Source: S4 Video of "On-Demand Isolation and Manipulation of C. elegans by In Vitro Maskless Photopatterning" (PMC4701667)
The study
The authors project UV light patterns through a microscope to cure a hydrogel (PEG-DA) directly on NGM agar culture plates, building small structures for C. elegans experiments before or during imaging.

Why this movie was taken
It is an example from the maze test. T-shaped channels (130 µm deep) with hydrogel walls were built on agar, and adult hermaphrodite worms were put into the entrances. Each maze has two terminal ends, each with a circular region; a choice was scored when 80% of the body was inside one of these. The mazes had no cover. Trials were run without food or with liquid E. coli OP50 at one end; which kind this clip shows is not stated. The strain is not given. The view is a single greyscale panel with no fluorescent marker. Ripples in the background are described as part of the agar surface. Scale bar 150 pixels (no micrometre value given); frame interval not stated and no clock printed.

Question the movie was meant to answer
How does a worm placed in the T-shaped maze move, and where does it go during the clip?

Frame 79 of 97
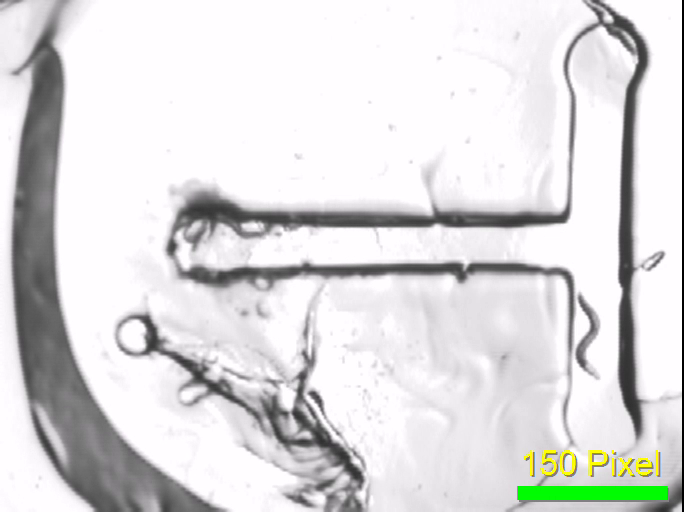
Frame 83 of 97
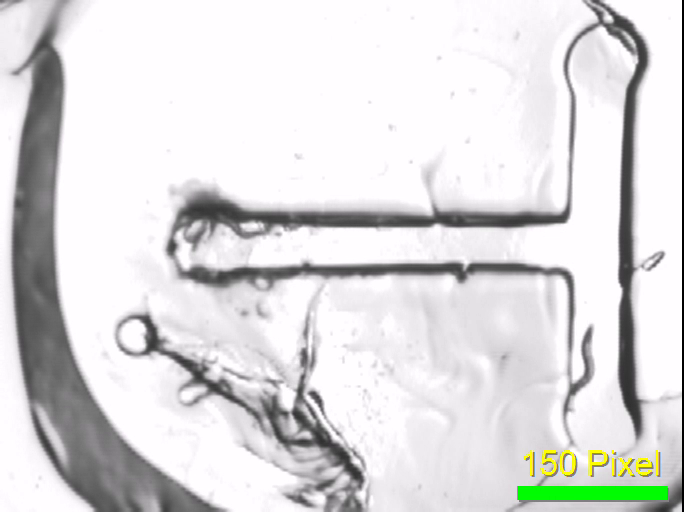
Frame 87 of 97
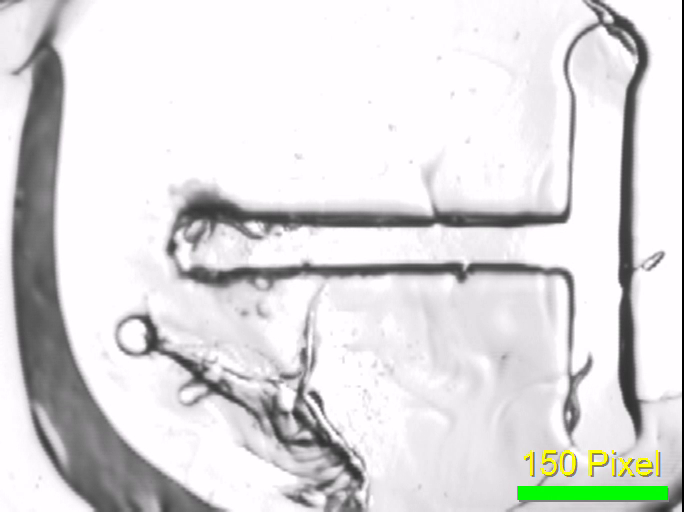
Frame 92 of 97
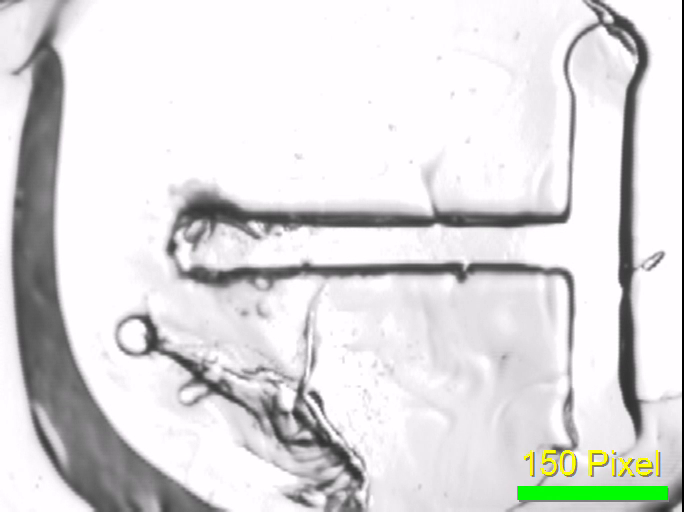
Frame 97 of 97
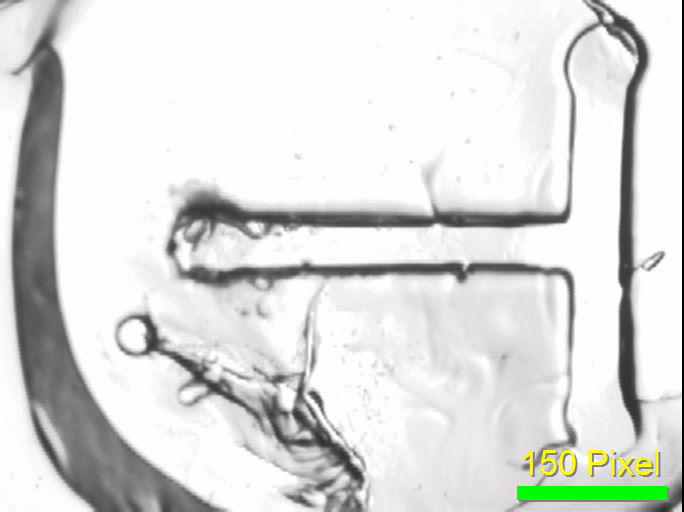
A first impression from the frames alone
The leading worm rounds the end of the wall and leaves the circular end head first, before its whole body has arrived. Seen: after frame 87 the arch in the circle collapses onto the wall. The front then appears beyond the wall's end, and the body is fed round the same edge while the tail is still being drawn in. By frame 97 only the rear part seems to remain inside. The background says the mazes were uncovered and that a choice is scored at 80% of the body inside. A worm that passes straight through the endpoint could be counted differently from one that stays. Inference: the worm climbs the low hydrogel edge, passes through an imperfectly cured gap, or wedges between gel and agar. The label hides part of the boundary, so the route is not resolved.

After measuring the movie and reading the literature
Worm crawls out of maze's circular end
In the clip said to show a worm "solving" an open-topped maze, the one worm that reaches an end (1 of 1) has about half or more of its visible body outside the wall when the clip stops, a kind of escape the authors say they saw and excluded.

What cannot be tested comes first. There is one maze clip and one arriving worm; it ends before the tail leaves, and a single overhead view gives no height. So completed escape, route and frequency are all untested.

What is seen is clear. The worm enters the lower arm, touches the left wall, pushes its head into the circle in an arch (frames 84-87), and lies flat along the wall. From frame 90 its front is outside, past the place where the wall's dark outline stops. A window outside the wall has no changed pixels in any tested frame up to 89, then 27 in frame 90 and 166-190 in frames 94-97. Drift is at most a quarter pixel. A nearby crease had leaked into my first masks; with it removed, 52-68% of the visible midline is outside in frame 97. The circle is closed by a faint lower rim, so it does not simply extend further.

Some measurements weaken the reader's wording. "Before its whole body has arrived" fails if the neck is drawn at y=380 and holds at y=390-397. The peak share of the body inside the circle is 0.66-0.94, so I cannot say whether the 80% rule was met.

The likeliest cause is crawling out of an open-topped maze at a low corner, about 55%. Against a clean climb, the crease beside the exit shifts about 1.6 px as the worm leaves, while a control crease does not move. The worm is pushing on gel or liquid there, and squeezing through a gap or beneath the gel remains possible.

The other movies hold no maze. In S1, however, a worm has its front across the hydrogel frame for sampled frames 703-1702 and is back inside by 1801. Wall crossing is therefore not unique to this clip, and a half-crossed worm may return. S2 and S3 show none in sampled frames.

The source paper already reports worms crawling upward and out of the uncovered mazes, as in earlier PDMS mazes, and excluded them. It does not say that "Worm solving a maze" ends this way. Fig 6b shows another run, with the lower end hidden; Fig 2d and the supplement add nothing on it. S1 Data could not be opened. Open agar structures elsewhere rely on surface tension to hold worms.

This is a real but ordinary event, already described by the authors in general. What is left is a small caution, from one worm, about how passing through an endpoint was scored.

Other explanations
1. A gap or crack in poorly cured or torn gel at the wall end, about 25%. For: exit exactly where the outline stops and the crease begins; local crease shift of about 1.6 px. Against: most of the outside body lies left of and above the crease, not in it.
2. Wedging between gel and agar, about 20%. For: local crease shift; body area drops from 1008 to about 715 px beside the wall. Against: a dark wall hides the body in the same way; the wall at y=415 returns to x=564. The paper says gel bonds to agar after five minutes of diffusion.
3. The circle extends further and the worm stays inside, under 5%. Against: visible rim.
4. Drift, splice or label artefact, under 1%: drift 0.25 px or less; body visible above the label.

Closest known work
PMC4701667 (the source, opened) is nearest: it reports the same phenomenon in the same assay; it does not link it to this clip. PMC2430527 (opened at passages): unsealed agar structures where surface tension confines worms; same open top, no maze end and no escape account in the passages read. PMC12450302 (search abstract only): gellan droplets that prevent escape. PMC10084024 (search result only): cites structured-maze learning work, which was not read. Left as new: only that this particular example clip ends with the worm partly outside.

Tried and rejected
Whether 80% was ever inside: undecidable (0.66-0.94). Edge sharpness as height evidence: confounded. My first reading that the crease did not move meaningfully was wrong: finer measurement with a control shows a local shift of about 1.6 px. My first statement that S1 shows no crossing was also wrong: the first frames viewed covered only about a tenth of that movie, and the rest shows one. Body size: the worm is about 100-110 px long, well under 0.3 mm on the scales of Fig 6, short for the ~1 mm the paper gives; scale or stage uncertain, not pursued.

